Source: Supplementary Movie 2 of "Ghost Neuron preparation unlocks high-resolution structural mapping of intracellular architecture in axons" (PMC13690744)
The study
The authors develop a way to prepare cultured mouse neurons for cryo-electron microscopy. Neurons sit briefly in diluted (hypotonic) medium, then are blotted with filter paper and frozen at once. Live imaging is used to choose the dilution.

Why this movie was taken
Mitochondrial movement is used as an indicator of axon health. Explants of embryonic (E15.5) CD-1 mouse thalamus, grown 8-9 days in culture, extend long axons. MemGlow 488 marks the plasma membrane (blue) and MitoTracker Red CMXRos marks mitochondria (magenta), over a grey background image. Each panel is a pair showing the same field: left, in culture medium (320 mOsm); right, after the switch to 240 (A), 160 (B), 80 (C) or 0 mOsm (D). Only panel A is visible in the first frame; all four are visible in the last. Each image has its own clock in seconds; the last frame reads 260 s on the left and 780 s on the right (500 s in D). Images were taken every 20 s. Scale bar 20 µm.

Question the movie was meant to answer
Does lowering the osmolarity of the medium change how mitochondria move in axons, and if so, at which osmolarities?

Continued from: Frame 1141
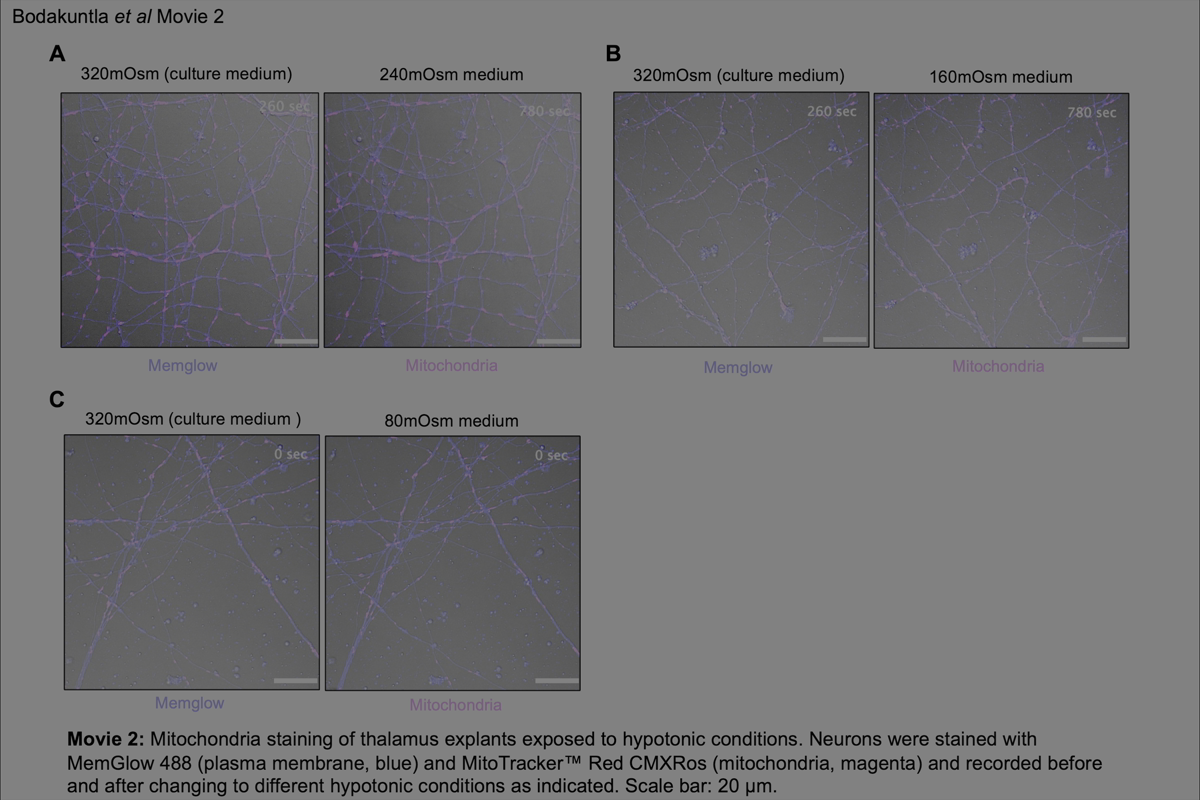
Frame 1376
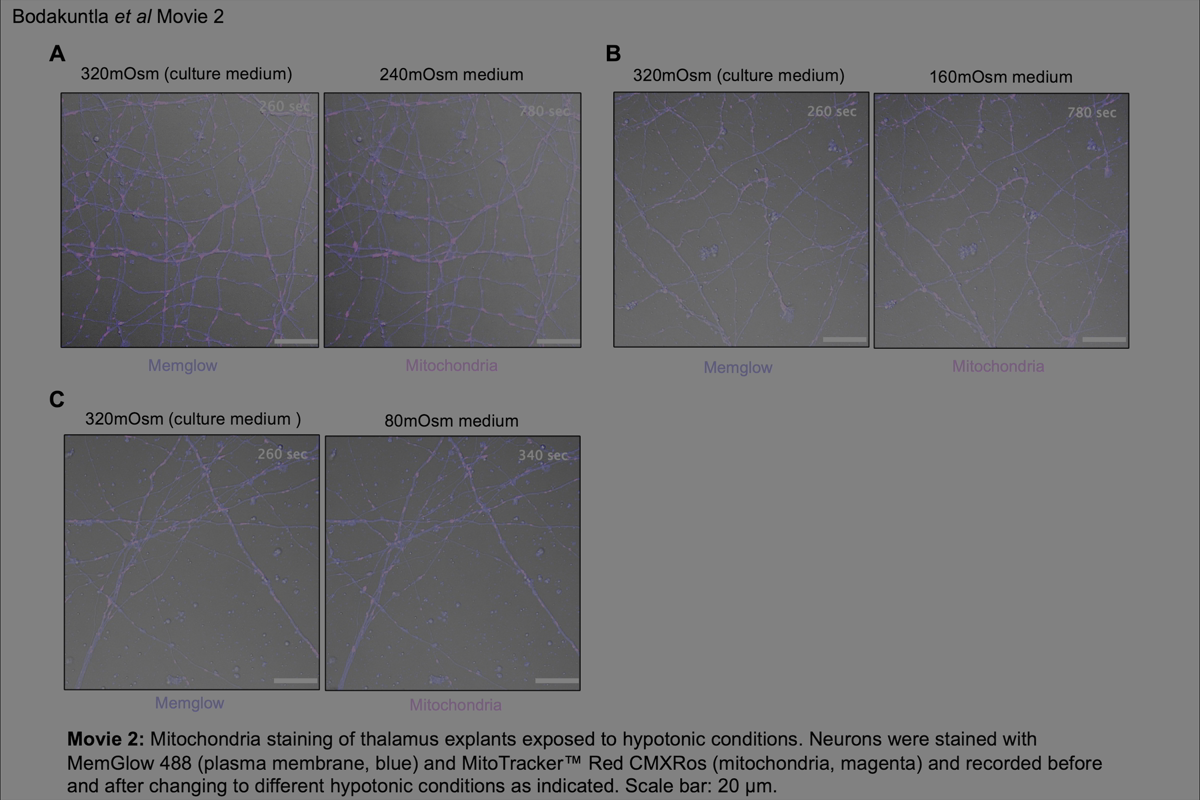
Axons in 80 mOsm keep transporting mitochondria through nearly six minutes, despite a fourfold dilution. On the horizontal axon a MitoTracker-labelled mitochondrion travels roughly 17 µm in about 130 s, and on the long diagonal axon another covers over 20 µm in about 150 s; positions on an oblique upper axon fit a faster run, perhaps 0.6 µm/s. Comparable movements occurred in this field in culture medium, and the mitochondrial pattern turns over about as much in both. Others stay put in both media, consistent with docking. Tracks, motors and ATP supply thus still work, though overlapping axons make some identities uncertain and a modest slowing could be missed.

MemGlow still traces the crossing bundles and the long diagonal axon along the same courses, with no measurable widening, new breaks or spreading beads. Axons this thin have so much membrane for their volume that water should equilibrate within about a minute, so the idea that little water has yet entered becomes unlikely. More probably, the spectrin-actin skeleton and microtubules resist swelling while ion efflux, perhaps through LRRC8 anion channels, limits it; modest widening would escape this resolution.

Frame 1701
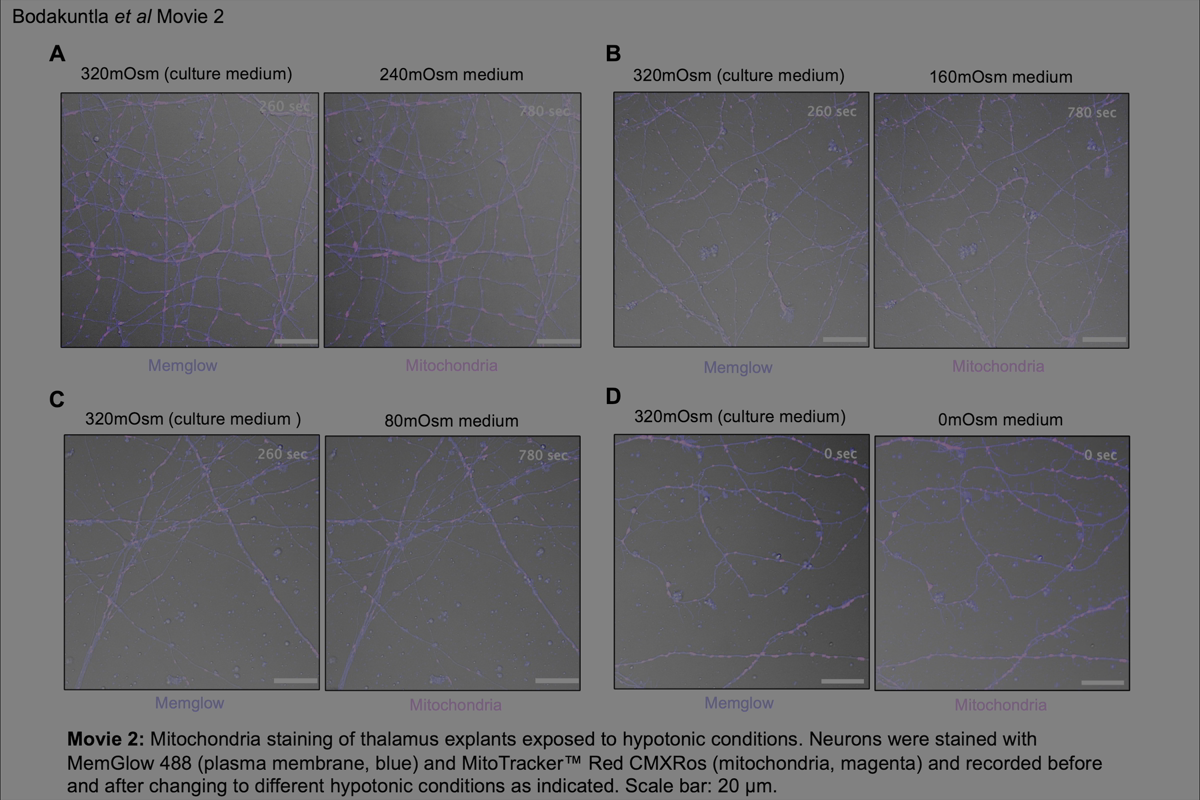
Axons at 80 mOsm reach the end of their 13-minute recording with transport still running. A MitoTracker-labelled mitochondrion on the horizontal axon travels nearly 40 µm between about 440 and 700 s, roughly 0.15 µm/s, and others run along the diagonal axon late in the recording. MemGlow still traces the same bundles, with no new breaks or widespread beading, so volume control and the cytoskeleton probably held.

New axons now meet 0 mOsm, where an ideal osmometer has no equilibrium volume and would swell until solutes leak out or its membrane ruptures. At this recording's time zero the looping axons remain continuous. MemGlow is brighter than in culture medium, the shafts look slightly wider and more fine side processes show, notably below the lower loop. Early swelling could widen the shafts, and the processes may be filopodia or membrane tethers, but the background is brighter too, so labelling or focus may contribute. MitoTracker marks discrete, often elongated mitochondria in both media, including along the lowest axon. If the medium lacks ions, calcium entry would be limited, making dilution of the cytoplasm and ATP loss likelier threats to transport, which one time point cannot test.

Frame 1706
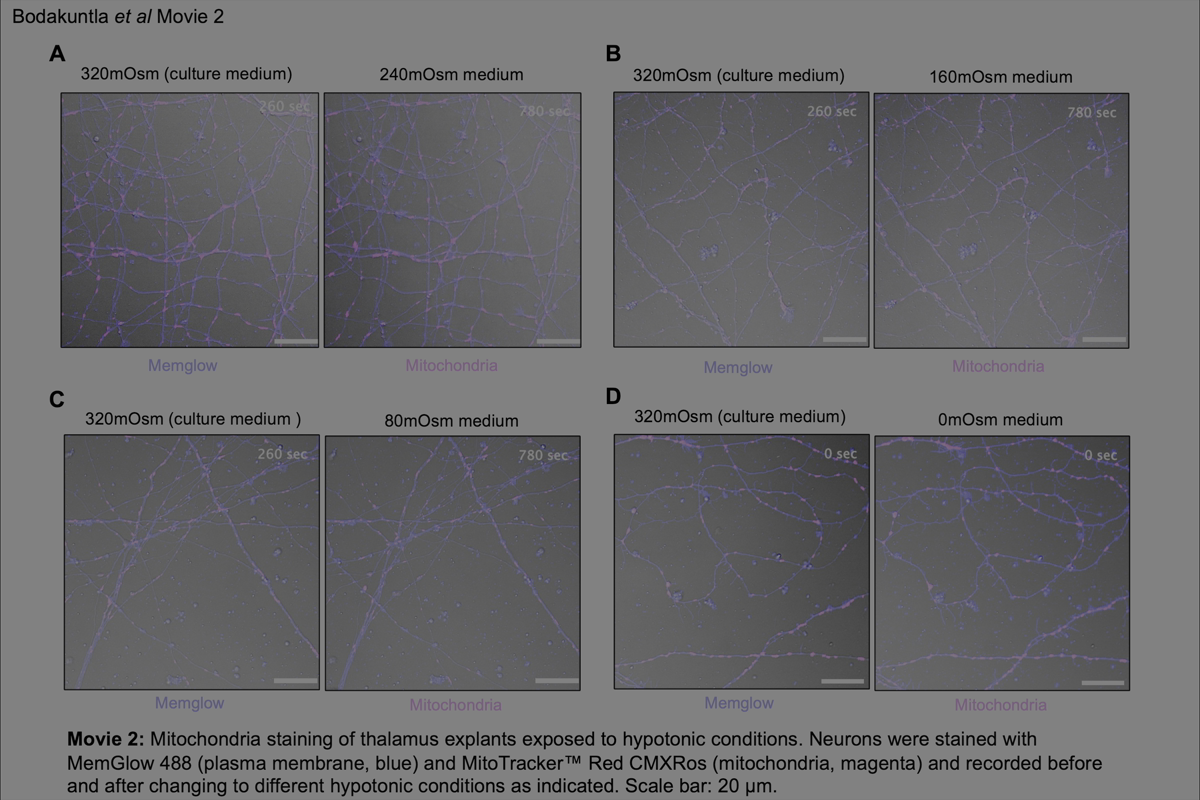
The axons in the 0 mOsm field have not visibly changed, because both clocks in this pair still read 0 s. The mitochondria holding their positions therefore say nothing about docking or arrest.

In this starting state, the fine MemGlow-labelled side processes occur along several axons, not just below the lower loop. Swelling that raised membrane tension would tend to draw such reserves flat. Their presence thus suggests that tension is not yet extreme, or that actin-supported filopodia resist it; better focus than in the culture-medium image remains possible. MitoTracker marks discrete mitochondria along many axons, including much of the lowest one.

Later time points must show whether mitochondria keep moving as ions and ATP become diluted, or stall, and whether the shafts bead or rupture.

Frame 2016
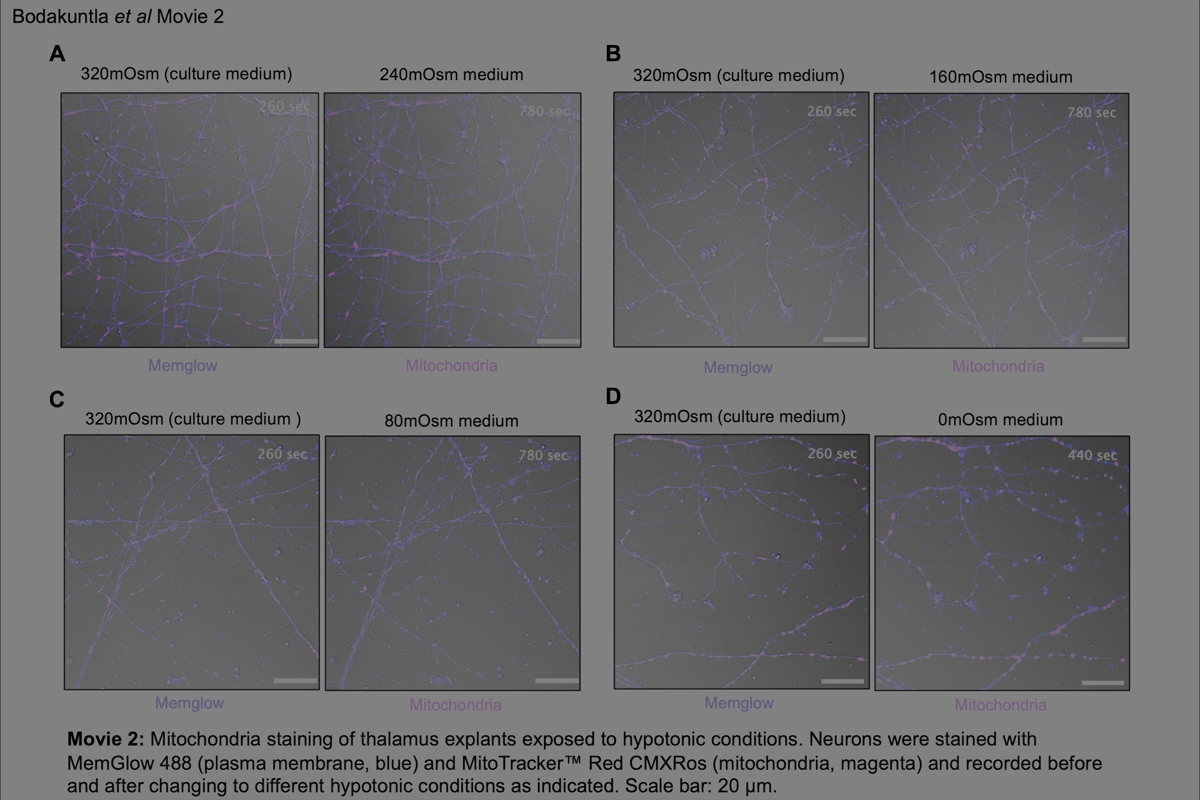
Axons in 0 mOsm lose transport first and then their shape. Early on, mitochondria still move: a small MitoTracker-labelled one on the axon crossing the upper loop passes a docked neighbour and covers about 13 µm in the first two minutes, then stops and only jitters. After about 140 s no comparable run appears, though a few shift by a few micrometres. Over the same two minutes mitochondria become rounder, more than in culture medium, consistent with osmotic swelling or fragmentation.

MemGlow shafts are still mostly continuous then. Swellings begin to stand out from about 100-120 s and are obvious from about 220 s, joined by thin or faint segments, a response not seen in the 240-80 mOsm fields here. Fine side processes also fade, perhaps drawn flat by rising tension, though bleaching or focus may contribute. In hippocampal axons, halving osmolarity enlarges existing varicosities, as membrane mechanics predicts (PMC11706780). Water entry has probably outrun solute loss here.

Because the crossing axon was still continuous when its mitochondrion stopped, pinched shafts are unlikely to explain that arrest. Diluted ATP, damaged tracks or calcium released from stores, as in hypotonically stressed fibroblasts (PMC6755523), are likelier.

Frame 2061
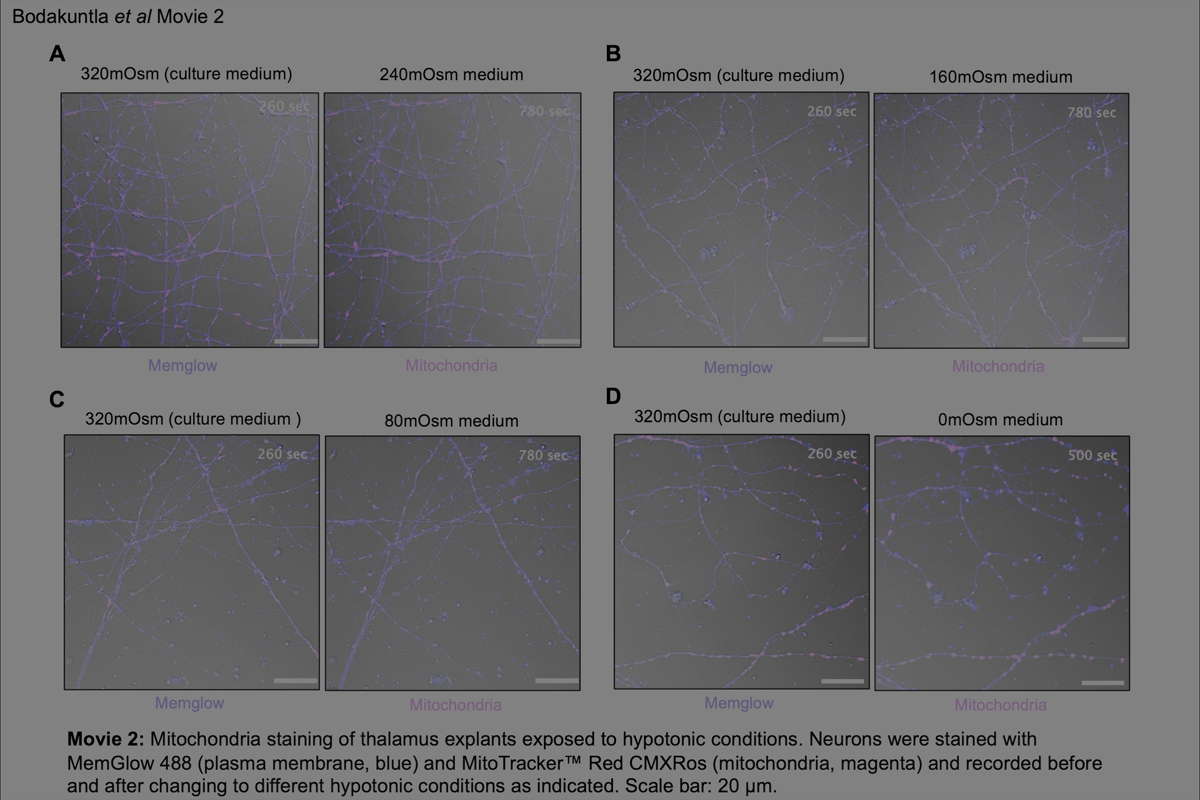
Axons in 0 mOsm remain arrested in the beaded state at 500 s, with little change in the last minute. MemGlow-labelled swellings along the loops and upper axons keep their places, without clear merging, bursting or recovery of smooth shafts. Pearling has probably slowed as solute leakage and membrane tension limit further swelling, but volume regulation has not restored axon shape.

The rounded MitoTracker-labelled mitochondria also hold position, including the row along the lowest axon. A run at 0.5 µm/s would cover about 30 µm in this minute, and runs of 10 µm or more were seen in the milder media. Because a mitochondrion was seen to run and then halt in this same field, stalled transport explains the stillness better than docking alone. Retained CMXRos does not show that these mitochondria are still polarised.

Across the movie so far, mitochondria keep moving at 240, 160 and 80 mOsm in structurally intact axons, and only 0 mOsm brings arrest and beading. In these fields the failure threshold for both thus lies below 80 mOsm. It may differ between cultures: in Supplementary Movie 1 of the same paper, many axons already look beaded in 80 mOsm.

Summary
Thalamic axons rely on microtubules, motors, ATP and low resting calcium to move mitochondria, while many mitochondria stay docked. Dilution draws water into the axon; membrane reserves, the cytoskeleton and ion efflux probably limit the swelling. At 240, 160 and 80 mOsm, shafts kept their courses for 780 s without widespread new beading, and some MitoTracker-labelled mitochondria kept moving to late in each recording. At 240 mOsm a mitochondrion entered a growing side branch; at 160 mOsm a growth cone advanced at about 1 µm/min, carrying mitochondria in its neck; at 80 mOsm one mitochondrion ran nearly 40 µm between about 440 and 700 s. In 0 mOsm, mitochondria still moved for about two minutes and became rounder, then stalled. Shafts beaded from about 100-120 s, obviously from 220 s, and were still beaded, with mitochondria nearly still, at 780 s. Probably water entry overwhelmed volume control and the cytoskeleton's resistance to pearling.

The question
Yes, but clearly only at the extreme. Mitochondria keep moving at 240, 160 and 80 mOsm (panels A to C, 0 to 780 s), and their pattern turns over about as much as in each field's own culture-medium record, so there is no arrest, though modest slowing could be missed. At 0 mOsm (panel D) runs are seen until about 120-140 s and not afterwards; from about 440 to 780 s the mitochondrial pattern is almost fixed, apart from shifts of a few micrometres. Docking alone does not explain this, since one mitochondrion was seen to run and then stop. The threshold for arrest therefore lies between 80 and 0 mOsm in these fields, with one field per dilution. It may vary: many axons look beaded at 80 mOsm in the same paper's Supplementary Movie 1.

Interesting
First, at 0 mOsm the last clear run ended at about 120-140 s on an axon that was still continuous, before beading became obvious at 220 s. Arrest may thus come from diluted ATP, calcium release or track damage rather than from pinched shafts. Confidence is moderate, because few mitochondria were moving and time zero may not be the switch. ATP, calcium and tubulin reporters imaged with MitoTracker during the switch would test this.

Second, growth continued in diluted medium: a side branch extended and received a mitochondrion at 240 mOsm, and a growth cone advanced at 160 mOsm. Actin remodelling and organelle delivery thus probably tolerate halved osmolarity. Confidence is moderate, with only a few tips seen. Many cones, imaged with an actin reporter before and after dilution, would test it.

Third, fine side processes faded at 0 mOsm as beads grew, perhaps because rising tension drew their membrane into the shaft. Confidence is low, since MemGlow dimmed throughout and bleaching or focus could hide them. A tension probe such as Flipper-TR, with z-stacks and return to culture medium, would test this and reversibility.

